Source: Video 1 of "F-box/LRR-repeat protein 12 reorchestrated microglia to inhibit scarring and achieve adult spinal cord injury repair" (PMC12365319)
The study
The authors examine FBXL12, the substrate-recognition part of an E3 ubiquitin ligase, in microglia (the resident immune cells of the central nervous system) after spinal cord injury in adult mice. In culture they change FBXL12 in the mouse microglial line SIM-A9 and look at cell shape, cytoskeleton, movement and growth.

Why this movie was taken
It is the wild-type reference in a set of four live-cell movies; the other three show cells overexpressing normal FBXL12, cells overexpressing a T128A point mutant, and cells lacking FBXL12. The caption says only "WT microglia"; the text indicates SIM-A9 cells. Single greyscale panel that looks like transmitted light, with no fluorescent marker described. The printed clock runs from 0 to 30 min over 72 frames (about 25 s apart if evenly spaced). A black scale bar is shown, but its length is not given.

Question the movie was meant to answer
How do unmodified microglia behave in culture over half an hour, in position, shape and cell edge, as a baseline for comparison with the altered cells?

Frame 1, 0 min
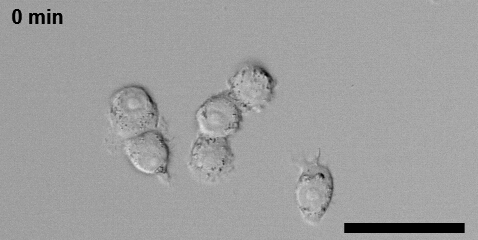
These are six SIM-A9 microglia, mouse immune cells from the line the text points to, resting on a culture surface with no label, so contrast comes from refractive differences at membranes, nuclei and granules. In the brain and spinal cord, microglia survey tissue by extending and retracting actin-driven processes, and after injury they migrate, engulf debris and proliferate. In culture the same machinery works at the cell edge: actin polymerisation pushes out thin lamellae and filopodia, adhesions hold them, and myosin contraction pulls back the rear. FBXL12 selects proteins for ubiquitination, so altering it could change this balance; these unmodified cells set the baseline.

At the start most cells are compact, with thick bodies and narrow spread margins. Two touch as a pair, three form a chain, and one sits alone. Several show a pale central region, probably the nucleus, with dark granules around it that could be lysosomes, other vesicles or lipid droplets. Two cells look polarised. The solitary cell has a forked process at one end and a tapered opposite end. The pair's upper cell keeps its nucleus close to one smooth edge, with a granule band and then a thin, faint sheet on the other side, the layout of a crawling cell with its nucleus set rearward. Its neighbour has a short tail, and a small ragged flap lies beside their junction. The lowest chain cell has a thin, ragged skirt. One frame cannot tell whether these edges are advancing or retracting, or whether the touching cells are recent sisters.

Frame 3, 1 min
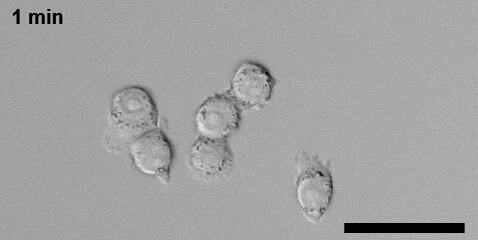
Within about a minute these microglia remodel their edges while most cell bodies barely move, which is the timescale of actin turnover rather than of net migration. The solitary cell shows it best: its two-pronged process broadens and fills in to a ragged fringe, as if branched-actin (probably Arp2/3-driven) lamella spread between and over the earlier spikes. Its tapered opposite end hardly shifts, so this end is a candidate front but not yet a moving one.

In the pair, the upper cell's thin sheet becomes more distinct on the side away from the chain, while the small flap near the junction on the other side persists. The lower cell is the exception: its body slides toward the chain by about a tenth of its diameter and rounds up, keeping its tail. Neighbour pushing or its own contraction could explain this. The top chain cell looks smoother, with a rounder body, yet a thin granular bridge still links it to the middle cell. All contacts hold.

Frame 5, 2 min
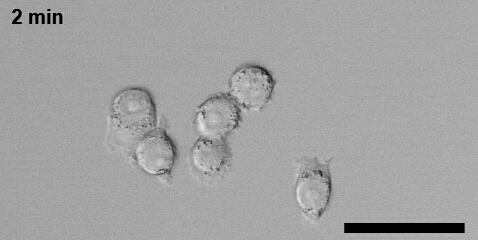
The microglia are still reshaping more than travelling, with protrusion and contraction now acting on different parts of the same cell. In the solitary cell, the ragged fringe consolidates into a broad sheet continuous with the body, with fine spikes at its corners. Its outer limit gains no ground, so actin assembly is probably filling the space between spikes while the outermost tips withdraw. The tapered end draws in only slightly.

In the pair, the upper cell's sheet gains a smoother edge and reaches alongside its neighbour. The lower cell shifts further toward the chain, keeping a drawn-out cap at the junction and its tail, which suggests that adhesions at both ends are holding.

In the chain, the top cell broadens toward the middle cell and the granular bridge shortens, by spreading, contraction or both. The lowest cell's thick body becomes more compact while its thin skirt stays out, consistent with cortical contraction above a still-attached margin.

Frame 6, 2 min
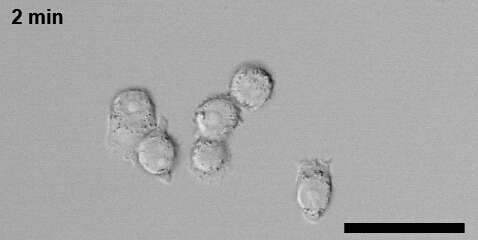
The microglia are still remodelling in place, now by folding and rounding more than by gaining or losing ground. In the solitary cell, the front sheet keeps its length and its corner spikes, but a dark transverse band appears just inside its edge. This would fit a poorly anchored lamella lifting or folding back into a ruffle, so actin is still active there without pushing the edge outward. Its opposite end rounds slightly without the body advancing, so this candidate front is still not producing travel.

In the pair, the upper cell's sheet straightens along its outer side, and the ragged patch at its corner beside the neighbour opens into a small folded flap, probably a ruffle. The lower cell keeps its junctional cap and tail.

In the chain, the top cell loses its broadened side and rounds up again, so that spreading was short-lived. The middle cell keeps its short spikes, and the lowest cell's body becomes rounder within its remaining skirt. Contacts persist, so local contraction has not separated the cells.

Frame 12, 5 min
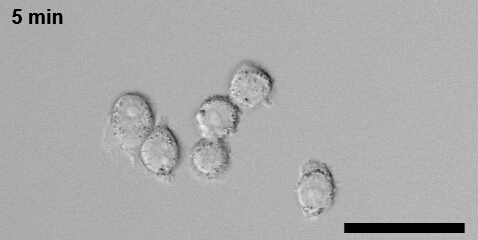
The microglia are now turning over individual protrusions within minutes, and both cells of the pair have begun to shift while the others stay put. Since the start the pair's upper cell has carried its nucleus and smooth rear edge toward its thin sheet by about a fifth of its diameter, at a steady pace. As its body compacts, its granules spread out from their earlier band and the ragged sheet pushes outward, away from the chain. Body advance behind a spread margin is what crawling looks like, probably actin at the front with contraction at the back. The lower cell slides sideways toward the chain, now about a third of its diameter from its starting place; its neighbour's advance may be displacing it. Its junctional cap narrows to a point and its tail shortens to a frayed tuft, consistent with partial adhesion release.

The solitary cell's pronged fringe gives way to a shorter, rounded cap beyond the dark band, while fine spikes appear on its flanks. Its rear draws up slightly, so the cell shortens rather than advances.

In the chain, the top cell extends a small new process on its free side late in the interval, and the lowest cell's skirt draws in. The middle cell barely changes, and the chain stays together.

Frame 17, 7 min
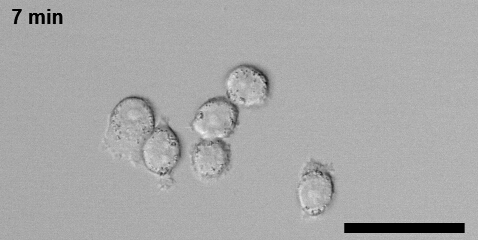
The microglia keep recycling protrusions, and regrowth now appears at edges that had just pulled back. The solitary cell's rounded cap breaks up into pointed spikes, which then fill in to a ragged fringe. This repeats the spike-then-sheet sequence of the first minutes, yet the body again fails to follow, so the candidate front is cycling without enough traction to pull the cell.

In the pair, the lower cell's tail lengthens into a thin stalk with a frayed tip while its body hardly moves. It is therefore probably an active protrusion, not simply the releasing rear I suggested earlier. The upper cell's body settles toward its ragged sheet, which stays spread.

In the chain, the top cell loses its small new process within about a minute, rounds up and shifts slightly toward the middle cell. The middle cell withdraws its pale bridge to the lowest cell, then bulges toward the pair and sends out a fine spike, probably a filopodium. The lowest cell's margin roughens, and the chain still holds.

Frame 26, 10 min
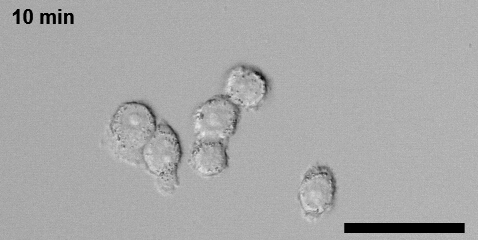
The microglia are beginning to differ in which protrusions they stabilise, and one of them is clearly travelling. The pair's upper cell keeps moving its nucleus and rear edge into its spread sheet and has now covered about a third of its own diameter. The sheet narrows as the body fills it but stays attached, so the cell is probably pulling itself onto an anchored front.

The lower cell turns its thin, frayed stalk into a thick, tapering process continuous with the body. Dark granules enter its base and the cell becomes more spindle-shaped, which strengthens the case for an active protrusion: actin probably extended and widened the tip first, then cytoplasm and organelles followed. Its body stays put.

The solitary cell draws its fringe back into a short, dark cap while a small ragged tuft grows at the other end. The cell may be testing a new direction, so the candidate front I named earlier is now doubtful.

In the chain, the middle cell's smooth outline roughens, mostly toward the pair and the lowest cell, and by the end its margin bridges the gap to the lowest cell again. The lowest cell pulls in most of its skirt and becomes more compact, suggesting that contraction or adhesion loss now outweighs spreading there.

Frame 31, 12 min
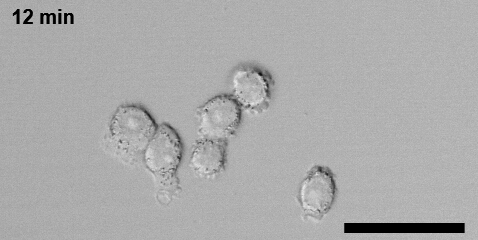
The microglia now combine protrusion with stronger contraction, and the chain rearranges. The top cell shrinks and rounds up, and within the last minute small rounded lobes join the spikes on its free side. These are probably blebs, formed where contractile pressure lifts membrane off the actin cortex, although small ruffles could look similar. The top cell itself barely shifts; the middle cell moves toward it, closing up on that contact and drawing away from the lowest cell, which stays near its place and grows short spikes around its margin. The middle cell may be pulling on its better-gripping neighbour or crawling along it.

In the pair, the lower cell's process first fans out into a thin sheet, then narrows to a granule-filled stalk. Its tip ends in a ring about a third as wide as the cell body, perhaps a curled ruffle or macropinocytic cup, or a bleb. The thick process was therefore less stable than I suggested. The upper cell continues its steady advance, and granules move into its sheet, so cytoplasm is following that spread margin.

The solitary cell loses its new tuft, then regrows a small flap there, still without travelling.

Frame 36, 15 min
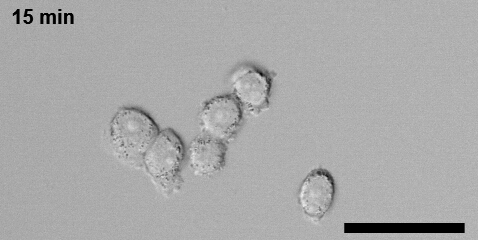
The microglia now let bodies follow anchored margins, most clearly in the pair. The lower cell's terminal ring shrinks to a small bright curl in the next frame and is then gone, too briefly to tell a collapsed ruffle, a closing cup or a retracting bleb apart. Its narrow stalk then shortens and broadens into a ragged, granule-containing sheet, while late in the interval the body starts to settle toward it and the neck fills in. Tip retraction and body advance together suggest that contraction is pulling against a partly adherent process. The upper cell continues the travel it began at the start, with granules spread toward its narrowing sheet. Because it moved while its neighbour's body stood still, it is probably crawling rather than being towed.

In the chain, the top cell's lobes become a pointed, ragged tuft, which favours ruffles over the blebs I proposed. On its opposite flank a smooth, blurred, pale bulge spreads outside the sharp body outline and stays for minutes, perhaps a lamella lifted off the surface or a slow bleb. The lowest cell broadens slightly toward the middle cell as the middle cell's body edges away.

The solitary cell withdraws its flap to a small knob, leaving a compact oval: another failed protrusion.

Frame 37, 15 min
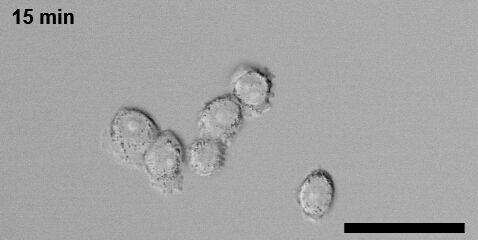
The microglia make only small adjustments within this clock minute, mostly continuing what they had begun. In the pair, the lower cell's body settles a little further into its process, whose tip draws in to a blunter, ragged sheet. Body and tip are still converging, which supports contraction against a partly adherent margin.

In the chain, the middle cell lengthens toward the lowest cell and its margin closes in on the contact, while the lowest cell becomes slightly rounder with a smoother free edge. The middle cell is probably spreading along its neighbour, though mutual pull could look similar. The top cell's pointed tuft breaks into short projections along its free flank, but its ragged skirt beside the middle cell persists, so turnover differs between margins of one cell.

The solitary cell absorbs most of its remaining knob and stays in place.

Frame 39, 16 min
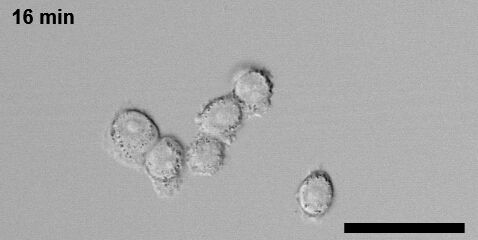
The lower cell of the pair is now drawing up its rear while its process holds. Over about a minute, its junctional cap flattens and its body rounds and settles toward the process, whose ragged tip narrows but no longer pulls back. Body and tip had been converging; now only the rear withdraws, as expected if myosin-driven contraction acts against a margin that grips better than the back. It is a quick crawling-like step, beside a neighbour that has been moving more slowly and steadily into its own sheet, and the pair stays joined.

In the chain, the middle cell's small knob toward the pair becomes more prominent, and its ragged margin reaches further along the lowest cell. The knob is smooth and rounded, so it may be a bleb or a small ruffle. The lowest cell spreads slightly toward the pair, narrowing that gap without clear contact. The top cell's separate projections merge into a more continuous dark rim, while its skirt and the pale bulge on its opposite flank persist. Two pale, rounded bodies are now distinct inside it; they could be a nucleus and a vacuole, or two nuclei, and nothing here separates these.

The solitary cell becomes rounder and stays in place.

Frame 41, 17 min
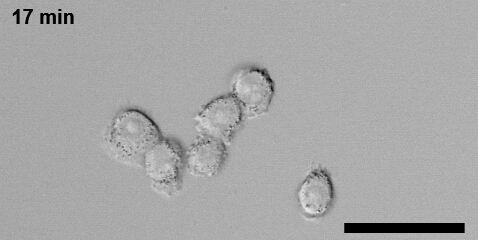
The microglia keep a crawling-like step going in one cell while others restart protrusion at edges that had been quiet. In the pair, the lower cell's rear draws in further and its body settles into the process, whose tip stays near its earlier position but becomes blunter and broader. Rear withdrawal against a holding tip again fits contraction with better grip at the front. The upper cell's sharp edge beside its sheet softens and granules reach further into that side, so the body is probably flattening into the sheet.

In the chain, the middle cell's rounded knob is replaced by a pointed, ragged fringe facing the pair, which favours actin-driven ruffling over a bleb. The top cell's skirt fills in and becomes more continuous with its body, while its dark free rim persists.

The solitary cell sends fine spikes from its dark-capped end, the original candidate front, and tapers toward them. Protrusion has therefore resumed there, without clear travel.

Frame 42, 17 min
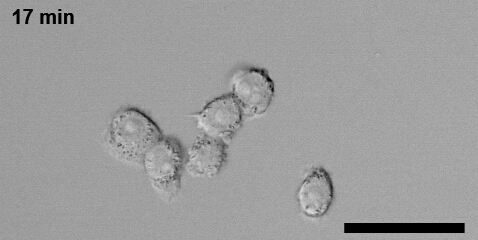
The middle chain cell is now concentrating its protrusion: in under a minute, the ragged fringe facing the pair becomes a smoother margin carrying one long, fine spike. That shape suggests a filopodium, built from bundled actin, although a retraction fibre left as the fringe withdrew could look similar. The cell body barely moves, so the spike may be probing the gap, and it touches no neighbour. Beside the lowest cell, the middle cell's margin gathers into a small folded flap, probably a ruffle. The lowest cell stretches toward that contact and its outline roughens, so both cells are remodelling the junction.

The top cell smooths its skirt, while the pale bulge that has covered its opposite flank for several minutes remains. Such persistence fits a lifted lamella better than a short-lived bleb.

In the pair, the lower cell's blunt process tapers again and its tip reaches slightly outward, so the holding front is still protruding. The solitary cell loses its fine spikes, keeps a small tuft, and draws in its rear margin without clear travel.

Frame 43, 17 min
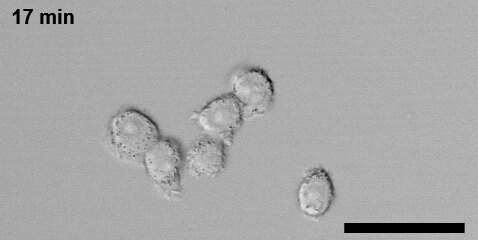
The middle chain cell has replaced its long, fine spike with a short, forked flap at the same site, within a single clock minute. Branched actin probably spread around the spike's base as its tip withdrew, repeating the spike-then-sheet sequence of the solitary cell. That favours an active filopodium over a retraction fibre, although a spike that simply collapsed and folded could look similar. The body has not followed, and the gap to the pair stays open.

In the pair, the lower cell's process narrows and lengthens slightly, and a ridge now crosses its tip, probably a ruffle where membrane lifts off the surface. The front is therefore still protruding, but its outermost edge may be poorly anchored.

At the chain's lower junction, the middle cell's folded flap reaches further along the lowest cell, which becomes a little more compact. The top cell's pale bulge shrinks to a small knob and its skirt becomes more ragged. The solitary cell stays in place, with only a tiny projection at its rear.

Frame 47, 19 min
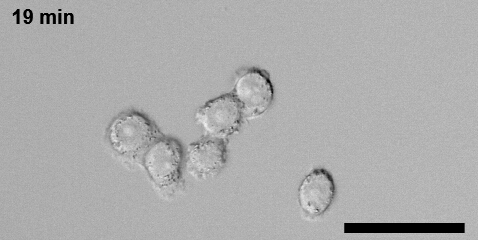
The microglia are moving protrusive activity from one side of the cell to another while bodies round up. The top chain cell consolidates its skirt beside the middle cell: the outer edge stays where it was but becomes smooth as granule-containing cytoplasm fills in behind it, so this contact margin is being kept. On its other flank the pale bulge sinks away and a small dark ruffle replaces it. The solitary cell smooths its dark-capped end and regrows a small flap at the opposite end. This alternation suggests that neither end holds a stable front.

In the pair, the lower cell's tip ridge is gone by the next frame, and its tapered process then shortens and widens into a ragged fringe with granules gathered at its base. Its body does not move, so the crawling-like step has stalled, probably because grip at the tip weakened. The upper cell moves on slightly and compacts, leaving its sheet ragged, but spreads a granule-containing shoulder along its neighbour.

The middle cell's forked flap shrinks to a knob, then widens into a fringe. Its folded flap on the lowest cell recedes, leaving a narrow contact.

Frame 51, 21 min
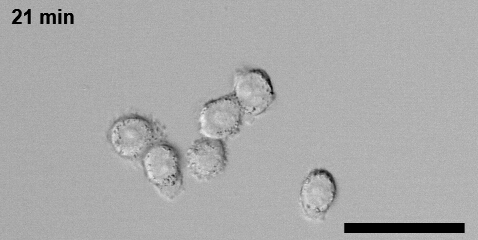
The pair's microglia both advance again, and the upper cell switches protrusion to another side. That cell has now carried its body about two thirds of its diameter since the start, and it loses most of the long-lived outer sheet it was moving into, while a ragged, granule-containing lobe grows at the junction, on the side facing the chain. Adhesions under the old sheet probably released as actin assembly and cytoplasm shifted to the new site. The lower cell's junctional cap flattens and its body settles further into its process, whose tip holds and narrows to a blunt triangle with granules clustered at its base. The crawling-like step I called stalled has therefore resumed.

The middle chain cell withdraws its fringe facing the pair to a smooth margin, then widens its contact with the lowest cell, so that probing ended without reaching the pair. The lowest cell shows a ring at its free margin in one frame, near 20 min, perhaps a curled ruffle or macropinocytic cup. The top cell throws up a large ragged tuft on its free flank that collapses within about a minute. Its body becomes angular and keeps its skirt beside the middle cell, with a small extra flap there.

The solitary cell broadens its flap and tapers toward it, but its body scarcely moves.

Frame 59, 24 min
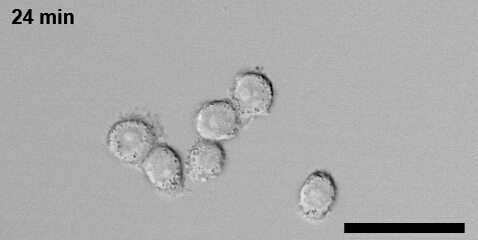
The lower cell of the pair has almost completed its small crawling step: its body settles into the old process, leaving a thin, spread skirt with a fine spike. The process first broadens into a fringe and then shortens, so its tip did not hold as I suggested; contraction and partial release probably absorbed it as the body moved.

The upper cell slows as the last of its old sheet disappears. Late in the interval it puts out a ragged fringe on its free side while its body still shifts away. The fringe reaches beyond where that margin stood a minute earlier, though no further than it lay near 20 min. New actin-driven protrusion is likely, but membrane trailing from the departing body may contribute.

In the chain, the top cell rounds up and withdraws its free sheet, and its skirt beside the middle cell draws out into a thin web. Small dark beads beyond its free end could be blebs or membrane remnants. The middle cell smooths, rounds and slips back toward the lowest cell, still touching both neighbours.

The solitary cell carries a small ring-like structure at its flap's base for about two minutes, inside the cell outline. Its persistence suits a vesicle, perhaps a macropinosome, better than a passing ruffle. The cell remains in place.

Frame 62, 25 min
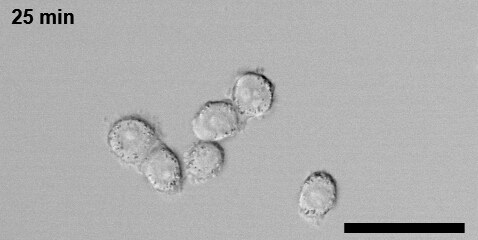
The pair's upper cell has ended its long advance and now edges back, while protrusion shifts toward the gap between chain and pair. For about 24 min its nucleus and rear edge moved steadily one way, about three quarters of its diameter in all; now both creep toward the ragged fringe on the former rear side as that fringe shortens. Its old sheet is gone, so it has probably lost the anchored front that it had been pulling against. The fringe may carry some grip, but the return is too small to prove it. The lower cell loses its fine spike and its body hardly moves, so its step has paused, and a flat seam becomes visible between the two cells.

The middle chain cell, smooth a minute ago, bulges toward the pair and becomes angular as its opposite upper edge flattens. The broad bulge stays continuous with the body, so cytoplasm probably moved into it under cortical tension, though early lamella spreading could look similar. The lowest cell extends a ragged, granule-containing margin toward the pair's lower cell, nearly closing that gap without clear contact.

The top cell thins its web beside the middle cell while their contact holds. The solitary cell draws its flap into a small ragged tuft, again without travelling.

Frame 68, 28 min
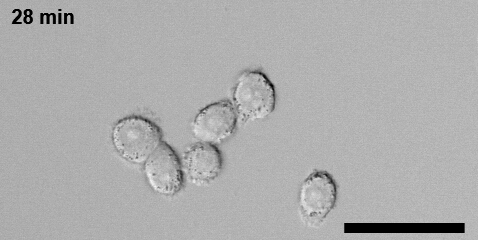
The microglia are tightening the space between pair and chain through small body shifts and renewed spreading at contacts. In the pair, the upper cell draws in its outer margin, rounds up and moves toward its neighbour. The lower cell regrows a broad, smooth cap along the junction and becomes more spindle-shaped. That undoes part of its rear withdrawal, so its crawling step has not settled into a lasting polarity. The lowest chain cell first pulls back its ragged margin, then re-extends it as its body shifts slightly toward the pair. The gap nearly closes, but true contact cannot be resolved.

Beside the middle cell, the top cell's web folds, briefly forms a ring, then becomes a tapered, granule-containing skirt. The ring could be a curled ruffle or macropinocytic cup; the granules show cytoplasm following this margin. The middle cell's bulge sharpens into a ragged tip, then rounds off, another probe abandoned.

The solitary cell widens its flap again, but its body stays put.

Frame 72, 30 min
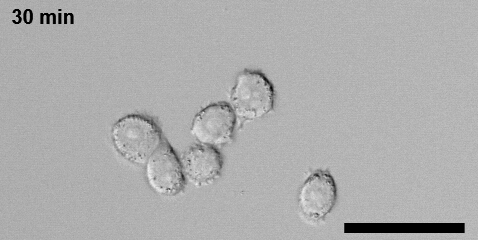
The microglia end the half hour still turning over their edges quickly, with all contacts kept and most bodies near where they began. The top cell draws its granule-containing skirt into a thin spike, so the cytoplasm that entered it did not stabilise it. This could be a retraction fibre or a filopodium. A small ragged projection persists across the contact, and the cell becomes more angular, with its pale rounded bodies still visible. The middle cell briefly roughens toward the pair, smooths, then forms a blunt corner.

In the pair, the lower cell's cap extends along its neighbour and fills the notch between them, so spreading along the contact continues as the upper cell's free fringe shortens. Neither body moves further, so both have stopped after their earlier advance. The gap to the lowest chain cell stays nearly closed as that cell edges slightly closer.

The solitary cell shrinks its flap and regrows spikes at its original candidate front, again alternating ends. The baseline is therefore mixed: active protrusion, probably actin-driven, in every cell; sustained polarised travel lasting most of the movie in one, stepwise travel in another, little net movement in the rest, and no division.

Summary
These six microglia, probably SIM-A9, repeatedly extend and withdraw thin margins, probably through actin assembly balanced against myosin contraction and adhesion release. All cells remodelled edges within a minute or so, often as spikes that filled into sheets, but only the pair travelled clearly. The upper cell of the pair moved its nucleus and rear edge steadily into a spread sheet from the start until about 24 min, covering about three quarters of its diameter at roughly 3% of a diameter per minute. It stopped and edged back soon after that sheet was lost. Its neighbour slid sideways toward the chain by about a third of its diameter in the first 4 to 5 min and built its tail into a granule-containing process from about 7 to 12 min. Its body then moved into that process in two steps, near 14 to 16 min and from about 19 to 25 min, ending as a smooth spindle about half a diameter from its start.

The chain's top and middle cells ended close to where they began, after the middle cell moved toward the top cell and back. The lowest cell edged toward the pair, mostly after 25 min. The solitary cell alternated protrusions between its ends and hardly travelled. No cell divided.

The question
The movie answers this partly. Unmodified microglia kept compact bodies while their edges changed continually, and travel varied from almost none to most of a cell diameter. The 0, 10, 24 and 30 min frames show the upper pair cell's advance and stop; the 0, 7, 16 and 30 min frames show the lower cell's tail becoming a process and then part of the body. The solitary cell and the top of the chain stay nearly stationary over the same time, which argues against whole-field drift. The 16 and 19 min frames show rapid edge turnover.

As a baseline it is limited: six cells, five of them in or near contact, one field, half an hour and an unstated scale. It cannot give a speed in micrometres, a growth rate or any effect of FBXL12. Actin, myosin and adhesion roles are inferred.

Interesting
First, the upper pair cell kept one direction for about 24 min, with its nucleus set rearward and its body flowing into a sheet, while its neighbours cycled protrusions in place. Stable adhesion under one sheet could explain this: fish keratocytes on weakly adhesive surfaces are small and round with highly variable protrusion and retraction (PMC3086868). Confidence is high for the travel, low for the cause. Cells carrying LifeAct and paxillin reporters on graded adhesive surfaces, with traction force microscopy, would test it. The solitary cell did not travel, but one cell cannot show whether contact matters, and the two paired cells did not move in step.

Second, the pair and the lowest chain cell converged, narrowing a clear gap at 0 min to near contact at 30 min. Nearly half of this came in the first 5 min from the pair's lower cell sliding sideways, perhaps displaced by its advancing neighbour; the chain cell moved mainly near the end. Mutual attraction is therefore only one option beside pushing, pull or chance. Tracking many pairs against randomised paths, with purinergic or chemokine receptor blockers, would test attraction.

Third, ring-like structures appeared near 12, 20 and 26 min at the margins of three cells, each clear in only one frame or so, and one small ring stayed inside the solitary cell for about 2 min before 24 min. The first three could be macropinocytic cups, curled ruffles or blebs; the lasting one looks more like a vesicle. Confidence is low. Fluorescent dextran uptake imaged with an actin reporter, with and without EIPA, would distinguish uptake from folding.

